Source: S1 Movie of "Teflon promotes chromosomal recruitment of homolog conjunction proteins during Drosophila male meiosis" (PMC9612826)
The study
The authors examine the role of the gene teflon (tef) in male meiosis of Drosophila melanogaster, where homologous chromosomes are held together as bivalents without crossovers. They image dividing spermatocytes live and track individual chromosomes.

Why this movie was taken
Earlier work on tef mutants used fixed cells; this films one live mutant spermatocyte (tef z2-3455/tef z2-4169) going through meiosis I. Magenta: His2Av-mRFP, chromosomes. Green: Cenp-A/Cid-EGFP, centromere dots, and MNM-EGFP, a conjunction protein that marks the pairing region of the X and Y chromosomes (also green). Frames are maximum intensity projections of spinning disc confocal stacks, 10 s apart. The same sequence is played twice: first with comet tails marking the X and Y centromeres, then with comet tails marking the chromosome 4 centromeres, so the clock restarts midway. Clock in h:min:sec, 0:00:00 to 0:47:08; scale bar 2 µm. The meaning of the magenta spot at lower left in the last frame is not stated.

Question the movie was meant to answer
How do the sex chromosomes and chromosome 4 move and segregate during meiosis I when tef is mutant?

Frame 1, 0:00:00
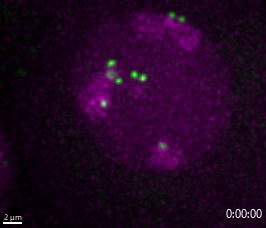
A Drosophila spermatocyte must send one homolog of each pair to each pole in meiosis I, and males do this without crossovers. From other work, conjunction proteins including MNM hold homologs together until anaphase I, so that each bivalent can attach to opposite poles and come under tension. Teflon is needed for this linkage in autosomes, whereas the X and Y pair at rDNA sequences without it. The movie therefore compares, in one mutant cell, a sex bivalent expected to stay linked with chromosome 4 homologs that may have lost their partner.

The cell is still in late prophase I: His2Av-marked chromatin is only loosely condensed, in territories pressed against the edge of a large round nucleus, with faint His2Av signal filling the nucleoplasm. Eight Cid dots are resolvable, matching eight chromosomes if each dot holds both sister centromeres. A diffuse MNM patch lies between two dots, probably the X and Y centromeres. The two close dots in the nuclear interior, with little chromatin, are probably the fourth chromosomes; their closeness in projection does not prove linkage. The left and bottom territories each carry a single autosome-like dot, possibly homologs already apart, as tef loss would predict.

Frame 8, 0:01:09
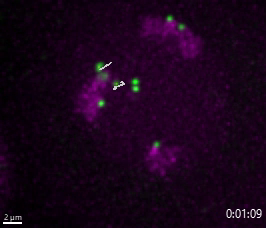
The nucleus is losing its barrier and entering prometaphase I. The nucleoplasmic His2Av haze fades steadily from about 20 s while the chromosome territories largely keep their signal, so unbound histone is probably leaking into the cytoplasm through a newly permeable nuclear envelope; bleaching would dim both. In Drosophila spermatocytes, the lateral envelope is known to persist around the spindle after permeability is lost (PMC5957430), so the chromosomes may still be partly enclosed. The territories also look slightly tighter, consistent with ongoing condensation.

The tracking tails confirm that the two Cid dots beside the MNM patch are the X and Y centromeres. They shift by only about a micrometre, and MNM stays next to them, as expected if the XY linkage is intact. The interior pair, presumably chromosome 4, turns but stays within about 1 µm in projection, so its homologs have not visibly parted. Nothing yet shows sustained poleward pulling. In other work microtubules stay out of the spermatocyte nucleus for 3–5 minutes after the haze is lost (PMC5957430), so these small shifts are more likely nuclear contents relaxing than kinetochore capture.

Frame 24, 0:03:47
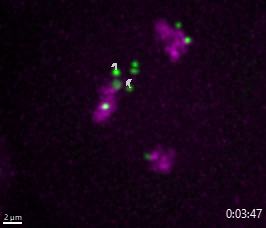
The spermatocyte is condensing its chromosomes in early prometaphase I, and its nuclear histone haze is now almost gone. Condensin and histone modification probably drive this compaction. His2Av becomes denser as each territory shrinks; the left and upper masses also draw inward while the lower one barely moves, so stage drift cannot explain the shift.

The X and Y centromeres jitter back and forth but remain about 2 µm apart with the MNM patch beside them, so their linkage still appears intact. The two presumed fourth-chromosome centromeres tumble repeatedly, yet stay under 1 µm apart in projection. This shared motion makes chance overlap less likely, but an attachment surviving without Tef remains a guess.

The lower autosome's centromere moves to the outer side of its chromatin and stays there, perhaps because the chromatin folds inward as it condenses. The upper pair remains together, so no homologs visibly separate here. The jitter has no lasting direction and is probably passive: in other work kinetochores meet microtubules only about 5 minutes after the nuclear haze is lost (PMC5957430), although no microtubules are labelled here.

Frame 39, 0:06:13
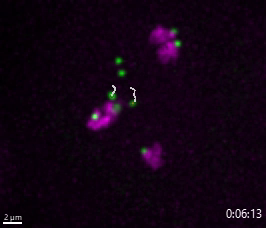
The spermatocyte's chromosomes shift as separate units but still slowly, so kinetochores have probably not begun the fast poleward runs that mark microtubule capture. The sex centromeres step only about 0.3 µm per 10 s, no faster than before. In other work, growing spindle microtubules sweep chromosomes inward without needing kinetochores (PMC5957430), which could account for slow shifts like these. The X and Y centromeres and the MNM patch move together by about 2 µm, yet the two centromeres stay little more than 2 µm apart. The pair therefore travels as one linked body, while the lower autosome moves slightly the opposite way, which argues against drift.

The presumed fourth-chromosome centromeres first move sideways by over a micrometre, then spread from about 0.7 to 1.6 µm apart before easing back to 1.3 µm. This exceeds their earlier spacing. It could be stretching of a surviving link, or two unlinked homologs starting to move independently; partial recoil slightly favours a link, but projection hides depth.

Condensation continues, and the upper chromatin resolves into two lobes, each with a centromere on the same outer side. They may be homologs lying side by side without a firm link, but they remain adjacent.

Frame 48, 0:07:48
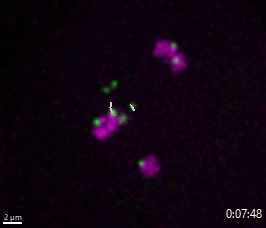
The spermatocyte's chromosomes are still being jostled rather than segregated: prometaphase continues with no pair committed to opposite poles. All the chromosomes shift the same way by differing amounts, so part of the motion is whole-cell or nuclear drift.

Against that drift, the presumed fourth-chromosome centromeres turn and rock while staying 1.1 to 1.3 µm apart. The earlier widening to 1.6 µm therefore did not progress, which favours a physical coupling, or at least confinement in one small space, over free homologs. The X and Y centromeres also swivel around the MNM patch, one dropping onto the chromatin while the other reverses direction, yet they keep a 2.2 to 2.4 µm spacing. Such reversals would fit changing kinetochore–microtubule contacts, though microtubules are not seen.

The two upper lobes pivot and their centromeres ease from about 1.4 to 1.6 µm apart, but the chromatin remains in contact. The lower autosome rounds up, its centromere still on the same outer side, consistent with further condensation and perhaps a one-sided attachment.

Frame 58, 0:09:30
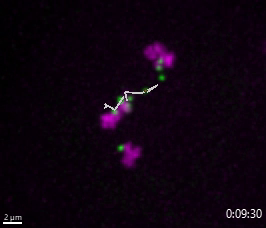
The spermatocyte's chromosomes now make abrupt, probably microtubule-driven moves. Such centromere-led jumps mark the start of kinetochore–microtubule contact in other spermatocytes (PMC5957430). The fourth-chromosome centromeres begin at about 8:20: they dip onto the sex chromatin, spring back by about 8:50 and run another 3 µm sideways by 9:10, always within about 1.2 µm of each other, as a coupled pair would. At 9:20 they part abruptly. One runs on toward the upper pair while the other drops toward the MNM patch, so they are nearly 4 µm apart as real pulling begins.

From about 8:40 one sex centromere runs 3 to 4 µm, nearly 2 µm in one 10 s step, too fast for condensation. Its partner follows more slowly, so their spacing stretches from 2.4 to about 4 µm, then shrinks to about 3 µm as the leader falls back. The MNM patch stays between them, so the bivalent behaves like an elastic link under unequal pull.

The lower autosome's centromere swings to the opposite side of its chromatin and back, so it has no stable one-sided attachment. The upper pair's centromeres swivel together until both face the cell interior, closely spaced.

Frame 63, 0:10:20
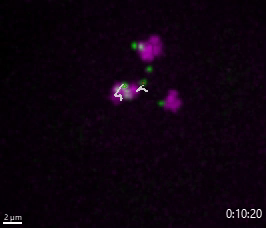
The lower autosome, until now on its own, makes the strongest directed move so far. It creeps toward the others at about 0.5–1 µm per 10 s with its centromere turned inward, then covers about 4 µm in the last 10 s. Only this chromosome moves so far, so drift cannot explain it. A leading kinetochore and this speed fit motor-driven sliding, probably by dynein along a microtubule, though neither is labelled. It stays a lone chromosome, with no homolog visibly beside it.

The sex bivalent keeps relaxing: its centromeres close from nearly 3 to about 2 µm, with MNM still beside them, supporting an elastic link. The left autosome is carried about 3 µm until it lies against the XY chromatin, so the chromosomes are gathering. The upper pair's centromeres again swing together and now face one side, which looks like orientation toward the same pole rather than opposite poles.

The fourth-chromosome centromeres stay apart. One waits alone near the upper pair, while the other slips past the MNM patch onto the far side of the sex and left-autosome chromatin. At 4–5 µm apart they no longer move as a pair.

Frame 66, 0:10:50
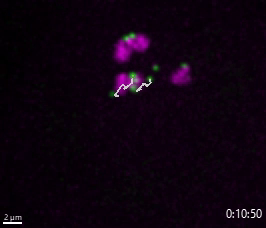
The lone lower autosome is still being moved by its centromere, probably through one kinetochore on a microtubule, but on a new course. Its Cid dot swings from the inward side to the front of the chromatin and travels over 4 µm, at 1–2 µm per 10 s. The chromatin first stretches out behind and only then follows, as expected for a pulled kinetochore with trailing arms. It now runs past the other chromosomes rather than joining them, so the earlier inward move was not stable gathering.

The upper pair again reorients as a unit: its centromeres, about 0.7 µm apart, turn to face away from the other chromosomes while the chromatin lobes splay behind them. This strengthens the idea of same-pole orientation, though what keeps them together is unknown.

The X and Y drift about 1 µm together, about 2 µm apart around MNM, so their linkage holds. One fourth-chromosome centromere emerges from the outer edge of the chromatin beside them, while its homolog stays on the opposite side near the upper pair. They remain about 5 µm apart with no sign of recoil, which fits two univalents attached independently.

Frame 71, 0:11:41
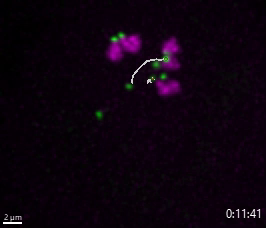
The two fourth-chromosome homologs, apart since about 9:20, now run the same way as separate chromosomes. Both are compact Cid dots with almost no chromatin. The first retreats steadily from the group after 11:01 at about 0.5–0.9 µm per 10 s; the second crosses from the other side, emerges from beside the sex bivalent at about 11:21 and follows. Their spacing falls from about 5 to 4 µm. The shared heading could mean attachment toward one pole, but microtubules are unlabelled and both may reverse. It does not by itself show a link between them.

The sex bivalent contrasts with this: one centromere sweeps nearly 4 µm while its partner hardly moves. The spacing grows from about 1.8 to 2.5 µm with MNM between them, so the link holds and probably bears load.

The lower autosome turns back, its centromere again leading toward the sex chromosomes. The upper pair's centromeres keep facing one side, supporting same-pole orientation.

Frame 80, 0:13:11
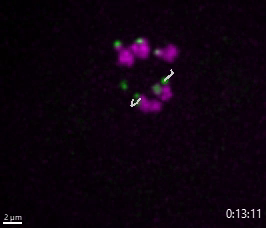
The spermatocyte's sex bivalent now takes its strongest load so far and springs back, the clearest evidence yet that X and Y remain linked. One sex centromere runs away beside the lower autosome, nearly 2 µm in the first 20 s, and the spacing widens from about 2.4 to 5.3 µm by 12:21. It then falls to about 3.7 µm as both ends move inward. MNM stays between them, nearer the other centromere. Opposed microtubule pulls, not yet stable, would fit.

The fourth-chromosome centromeres reunite after more than two minutes apart: they close from about 4 to 1.2 µm in 20 s by moving toward each other, then pivot 0.7–1.7 µm apart and finally appear to overlap. A residual extensible link could pull them back, or independent homologs could be drawn to the same region; having been up to 5 µm apart favours the second but does not prove it.

The left autosome peels away from the sex chromatin as a lone chromosome, its centromere protruding toward the upper pair. That pair's centromeres jump to about 2.4 µm apart in the last 10 s, still facing the same side with chromatin touching, so separation is only suggested.

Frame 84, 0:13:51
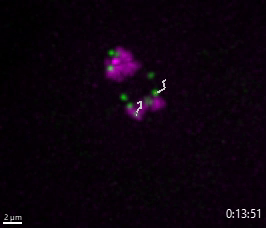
The autosome that had left the sex chromatin is now pulled centromere-first onto the upper pair, probably by one kinetochore sliding along a microtubule. Its Cid dot speeds up from about 1 to 2 µm per 10 s and crosses nearly 5 µm of chromatin, with its arms trailing. The three centromeres end on the same side, suggesting a shared pole, though the merged chromatin may be only projection overlap. The lower autosome, possibly its homolog, stays beside the sex bivalent.

The upper pair's centromeres return from 2.4 to 0.6 µm apart, so the jump at 13:11 was not separation.

The fourth-chromosome centromeres part again: 0.7, 1.1 and 1.6 µm, then nearly 4 µm as one leaps about 2 µm across toward the leading sex centromere. Its partner stays near the lower autosome. Such independent motion weakens the case for a lasting link, but they reunited before from this distance.

The X and Y stay about 3 µm apart around MNM, still linked.

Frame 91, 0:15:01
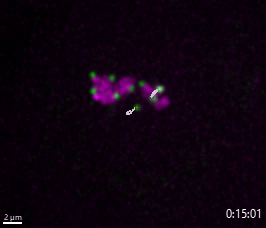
The sex bivalent is now holding a steady load, perhaps an early sign of bi-orientation. Its centromeres stay 3.1–3.5 µm apart along almost the same axis for over a minute, with MNM between them, whereas earlier stretches sprang back. One centromere now stands well clear of visible chromatin, as expected if opposite-pole pulls stretch a thin connection, though no spindle is labelled.

The unlinked-looking autosomes keep changing course. The chromosome that joined the upper pair leaves within 10–20 s, centromere leading, so my reading of shared polar orientation at 13:51 was premature. It waits apart, its centromere turning toward the sex bivalent, then joins a row between that bivalent and the pair. The upper pair's centromeres still face away from the others, spreading to about 1.7 µm with chromatin touching.

The fourth-chromosome homologs follow separate paths and do not reunite. The one that had leapt toward the sex bivalent runs back more than 3 µm toward the autosomes by 14:31, while its partner first moves outward and then climbs onto the upper pair's chromatin. They end about 2.4 µm apart among the autosomes, so shared crowding rather than a link may keep them near each other.

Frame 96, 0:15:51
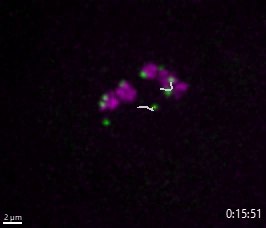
The autosomes are still being shuffled singly, and the upper pair is now coming apart. Its two lobes become distinct rounded masses, and their probable centromeres widen from about 1.7 to just over 3 µm by 15:41 and stay there, unlike the earlier jump that closed at once. The chromatin still touches in projection, so separation is likely but incomplete. The shared face is lost too, weakening my same-pole reading.

The third autosome detaches and moves nearly 3 µm to lie beside the lower autosome and the sex bivalent. They could be homologs, but nothing shows a link.

The fourth chromosomes look unpaired. One nearly chromatin-free dot passes across the upper pair and emerges on its far side, roughly 3 µm in 20 s between 15:21 and 15:41, probably motor-driven; its partner settles beside an autosomal centromere, about 2.7 µm away.

By contrast, X and Y keep a 3.1–3.4 µm spacing around MNM while the bivalent shifts and tilts about 20°. That steadiness supports balanced tension on a surviving link.

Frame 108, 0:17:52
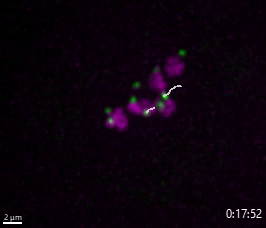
The autosomes are still being moved one by one, and by the end all four large ones lie as separate bodies, each with its own centromere. Intact conjunction would leave two bivalents, so this is the clearest sign yet of lost autosomal linkage. The two autosomes that had opened to just over 3 µm first close up again, their centromeres about 1 µm apart or less by 16:52, so the separation I suggested at 15:51 did not last. Between 16:52 and 17:12 one of them crosses about 4 µm to the two autosomes beside the sex bivalent, probably pulled by its kinetochore. That cluster then breaks up within 40 s, but identities are lost in the crowding, so the final neighbours need not be the original pair.

The fourth-chromosome homologs behave as loosely. They drift from nearly 4 µm apart at 16:11 to near overlap by 17:42. In the next 10 s one darts away, leaving them about 4 µm apart, consistent with univalents that meet without holding each other.

The X and Y stretch to nearly 4 µm, then ease to 2.8 µm as the bivalent tilts and shifts, with MNM still between or beside them. The link holds, but the balanced tension I inferred was not yet stable.

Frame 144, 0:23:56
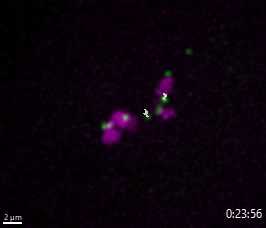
The spermatocyte's sex bivalent now appears stably bi-oriented: opposite-pole pulls probably balance across a surviving X–Y link. Its centromeres stay about 2.5–3.0 µm apart on nearly the same diagonal for six minutes, with little net movement and the MNM patch between or beside them. The stability missing at 17:52 has apparently arrived.

The autosomes, by contrast, leave the middle for the two ends of that axis, as expected of univalents attached to one pole, though no spindle is labelled. One crosses past the bivalent between 18:52 and 19:52, making the split three to one. Another briefly returns beside a sex centromere at 21:54, so attachments still change.

The fourth-chromosome homologs separate most clearly here. They meet again at about 1.3 µm, then at 18:32 jump in opposite directions to nearly 6 µm apart within 10 s. One goes with the lone autosome and passes about 3 µm beyond its centromere; the other lies at the outer edge of the other three. By about 23:00 they are roughly 13 µm apart, too far and too independent for a bivalent under balanced tension. Such a split could arise by chance without linkage. Anaphase has not begun, since X and Y remain joined.

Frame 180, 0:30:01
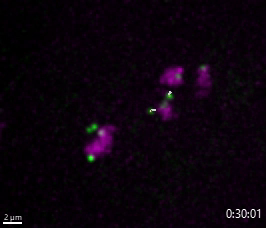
The unlinked autosomes are still changing poles in prolonged prometaphase, probably because a univalent cannot create the balanced tension that stabilises kinetochore attachments. One seems to visit the sex bivalent and return to its group around 25:58. At 29:00 two of the three autosomes in that group again lie close to the bivalent. By 30:01 one has passed it, moving roughly 5 µm to the lone autosome's side, while the other has rejoined the opposite group. The split is now two to two, but that could arise by chance and does not show that homologs have separated correctly.

Chromosome 4 changes sides twice. From about 23:56 the homolog with the larger group runs some 8 µm in a minute, past the sex bivalent to the lone autosome's side, and the two meet there within about 1.5 µm by 26:08. Both then travel back toward the larger group, first up to 4.5 µm apart, and close to under 1 µm by about 29:10. Being together near one pole now makes nondisjunction possible, but such switching shows that neither attachment is fixed.

X and Y stay about 2.2–2.8 µm apart around MNM, still linked and apparently bi-oriented; anaphase has not begun.

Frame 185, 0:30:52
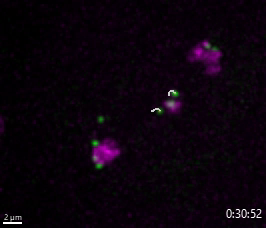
The autosomes are now drawn out to opposite poles while the X and Y stay joined between them, so this is univalent poleward movement rather than anaphase. In the upper pair, the autosome that recently passed the sex bivalent keeps going. Its centromere leads by about 4.5 µm until it lies under 1 µm from its neighbour's, both on the outer face. The opposite pair retreats about 1 µm the other way, and its centromeres close from nearly 3 to under 1 µm. Such clustering fits kinetochores converging on each spindle pole, and the two-to-two split holds.

The presumed fourth-chromosome homologs part again. From about 30:32 one heads back toward the sex bivalent while its partner stays by the lower autosomes, widening from about 0.7 to 2.5 µm. Its attachment has probably changed, so joint retention at one pole is less certain.

The X and Y centromeres shift slightly together, about 2.5 µm apart around MNM, supporting an intact link.

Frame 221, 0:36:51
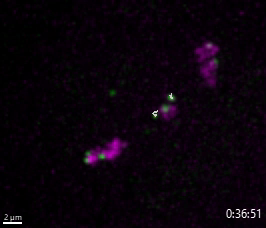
The spermatocyte remains in a prolonged prometaphase- or metaphase-like state: the sex bivalent holds steady while unlinked chromosomes still slip. The X and Y centromeres stay about 2.5 µm apart on the same axis, with the MNM patch beside them, as expected for a surviving link under balanced tension. Anaphase has not begun.

The presumed fourth-chromosome homologs part further, from about 2.5 to nearly 7 µm. One travels about 3 µm mainly in the first two minutes, then lingers to the side of the spindle axis, roughly 5 µm from the nearest sex centromere; its partner stays with the lower autosomes. It is therefore not joining the sex bivalent, as its heading at 30:52 suggested. It may be weakly attached.

The autosomes keep their two-to-two split, but clustering loosens. The upper centromeres spread to almost 2 µm by 32:54, and after 33:54 one lower autosome shifts inward, leaving two lobes. Probably their one-sided attachments still adjust, without a homolog's opposing pull.

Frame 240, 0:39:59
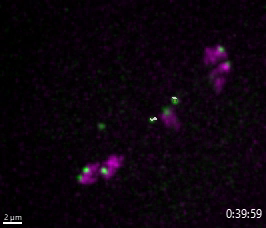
The spermatocyte's unlinked chromosomes move further toward the poles while X and Y stay joined, so anaphase I is not yet established. The autosome groups separate gradually, their centromeres going from about 17 to nearly 19 µm apart, and each group stays two to two. Over the same time the X–Y spacing widens from about 2.6 to 3.1 µm. Spindle elongation could do both, but the X–Y value is within its earlier range and the MNM patch persists between the centromeres, so the linker has not visibly been lost.

The wandering chromosome 4 homolog changes course and travels almost 4 µm in an uneven run toward the lower autosomes. Its distance to the nearest centromere there falls from about 7 to 5 µm. Because its presumed partner is already in that group, the two fourths again appear headed for the same pole. Its directed motion suggests a microtubule attachment, so the weak attachment I suggested at 36:51 may have been temporary.

In both autosome pairs a clearer gap divides the chromatin, so each pair is two separate univalents.

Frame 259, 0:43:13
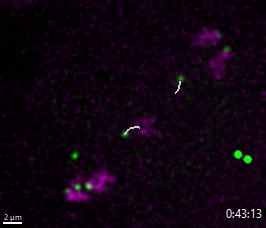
The spermatocyte has entered anaphase I: the X–Y link gives way and the two sex chromosomes separate to opposite poles. Their centromeres, 3 µm apart at first, reach 3.5 µm by 41:00, 4.7 µm by 42:12 and over 8 µm by 43:13, accelerating without the recoil seen earlier. The MNM patch drops sharply by about 41:30 and is no longer visible by 42:42, just as separation speeds up, fitting release of the conjunction complex. The neighbouring Cid dots keep their brightness, so bleaching does not explain the loss. In other work, separase cleaves the complex's UNO subunit at this transition (PMC7529252); that is only inferred here. The sex chromatin stretches and trails, mostly behind the lower centromere.

The autosome groups, already two to two, move from about 19 to 22 µm apart, probably through spindle elongation. The wandering chromosome 4 homolog travels about 4 µm toward the group holding its partner, strengthening the prediction of fourth-chromosome nondisjunction. Its Cid dot stays single as it moves, as expected if its sister kinetochores go together to one pole.

Eight centromeres are accounted for, so no chromosome is lost as anaphase begins.

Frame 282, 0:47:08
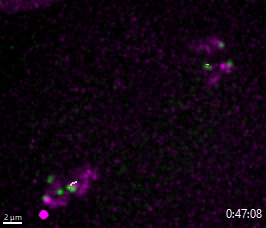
The spermatocyte completes poleward segregation of X and Y and reaches late anaphase I or telophase I. The sex centromeres go from about 8 to 19 µm apart. The autosome groups separate by only about 1 µm more, so most of this motion is the sex chromosomes moving toward the poles, probably pulled by shortening kinetochore microtubules. The lower centromere moves fastest, nearly 3 µm per minute until about 45:15, then slows as it joins its group with its chromatin trailing. The upper one stops beside its autosomes after a shorter path. X and Y thus disjoin one to each pole without Tef.

The wandering chromosome 4 homolog enters the lower group and ends under 2 µm from its own homolog, so both fourth chromosomes reach the same pole. Three centromeres now lie at the upper pole and five at the lower, all five distinct at about 46:06 before two overlap. In this cell the fourth chromosomes have undergone nondisjunction, giving a three-to-five division instead of the normal four to four. The two-to-two autosome split does not show that each pole received one of each pair.

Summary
In male meiosis I, a link between homologs lets opposing spindle pulls create tension that stabilises kinetochore attachments. This tef mutant spermatocyte keeps that link for X and Y but not for chromosome 4, and apparently not for the large autosomes.

Nuclear histone leaked out in the first minutes, and the chromosomes condensed. From about 8:20, chromosomes made abrupt centromere-first runs, probably along unlabelled microtubules, and the fourth chromosomes parted at 9:20. The X and Y stretched to 5.3 µm by 12:21, then recoiled, with the MNM patch between them. By 17:52 four large autosomes lay separate. From about 18 to 40 min X and Y held about 2.2–3.1 µm apart, apparently bi-oriented, while autosomes moved poleward and sometimes switched sides, settling two to two around 30:01. At 41:00–43:13 the MNM patch was lost and X and Y separated without recoil, reaching opposite poles by 47:08. Both fourth chromosomes ended at the same pole, giving three centromeres at one pole and five at the other.

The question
Largely yes, for this cell. X and Y stay linked around MNM, bi-orient and segregate one to each pole (12:21, 17:52–39:59, 41:00–47:08).

The chromosome 4 tails in the second play show the opposite behaviour. The homologs stay close until 9:10, part to 4–5 µm, meet again by 12:01, and then separate and rejoin repeatedly. At 18:32 they jump apart in opposite directions, reaching about 13 µm by 23:00. One then crosses some 8 µm in a minute, and both travel to the lower side. One lingers off-axis near 36:51, but both finish at the lower pole, less than 2 µm apart: nondisjunction. One mutant cell, without a matched control, cannot give a frequency, and which large autosomes are homologs remains unknown.

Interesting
Anaphase began although univalents still lacked partners. This fits other work: unlinked univalents in mnm mutants jump for longer than bivalents but settle after about 25 minutes, and exit from meiosis I is then delayed (PMC5957430). The checkpoint may accept one-sided or merotelic attachments, or the cell may slip past it; which is a guess. Imaging labelled Mad2 or BubR1 with microtubules would test this.

The fourth-chromosome centromeres stayed within 1.6 µm for nine minutes and made joint runs of about 3 µm, parting about a minute after fast movements began. Some association may therefore survive without Tef but be too weak for spindle force. In mnm mutants, too, bivalents still intact at first split by the time spindle forces act (PMC5957430). I have moderate confidence, since projection hides depth. Homolog-specific DNA labels, 3D distances and topoisomerase II perturbation would help.

MNM dropped sharply by about 41:30, as X–Y separation accelerated from an already widening 3.5 µm. The centromere signal stayed bright, so bleaching is unlikely. In other work MNM loss starts with poleward autosome movement and sex chromosome separation lags slightly (PMC7529252). The link may yield progressively rather than in one step. Quantifying MNM against spacing in many cells, with cleavage-resistant UNO, would test this.

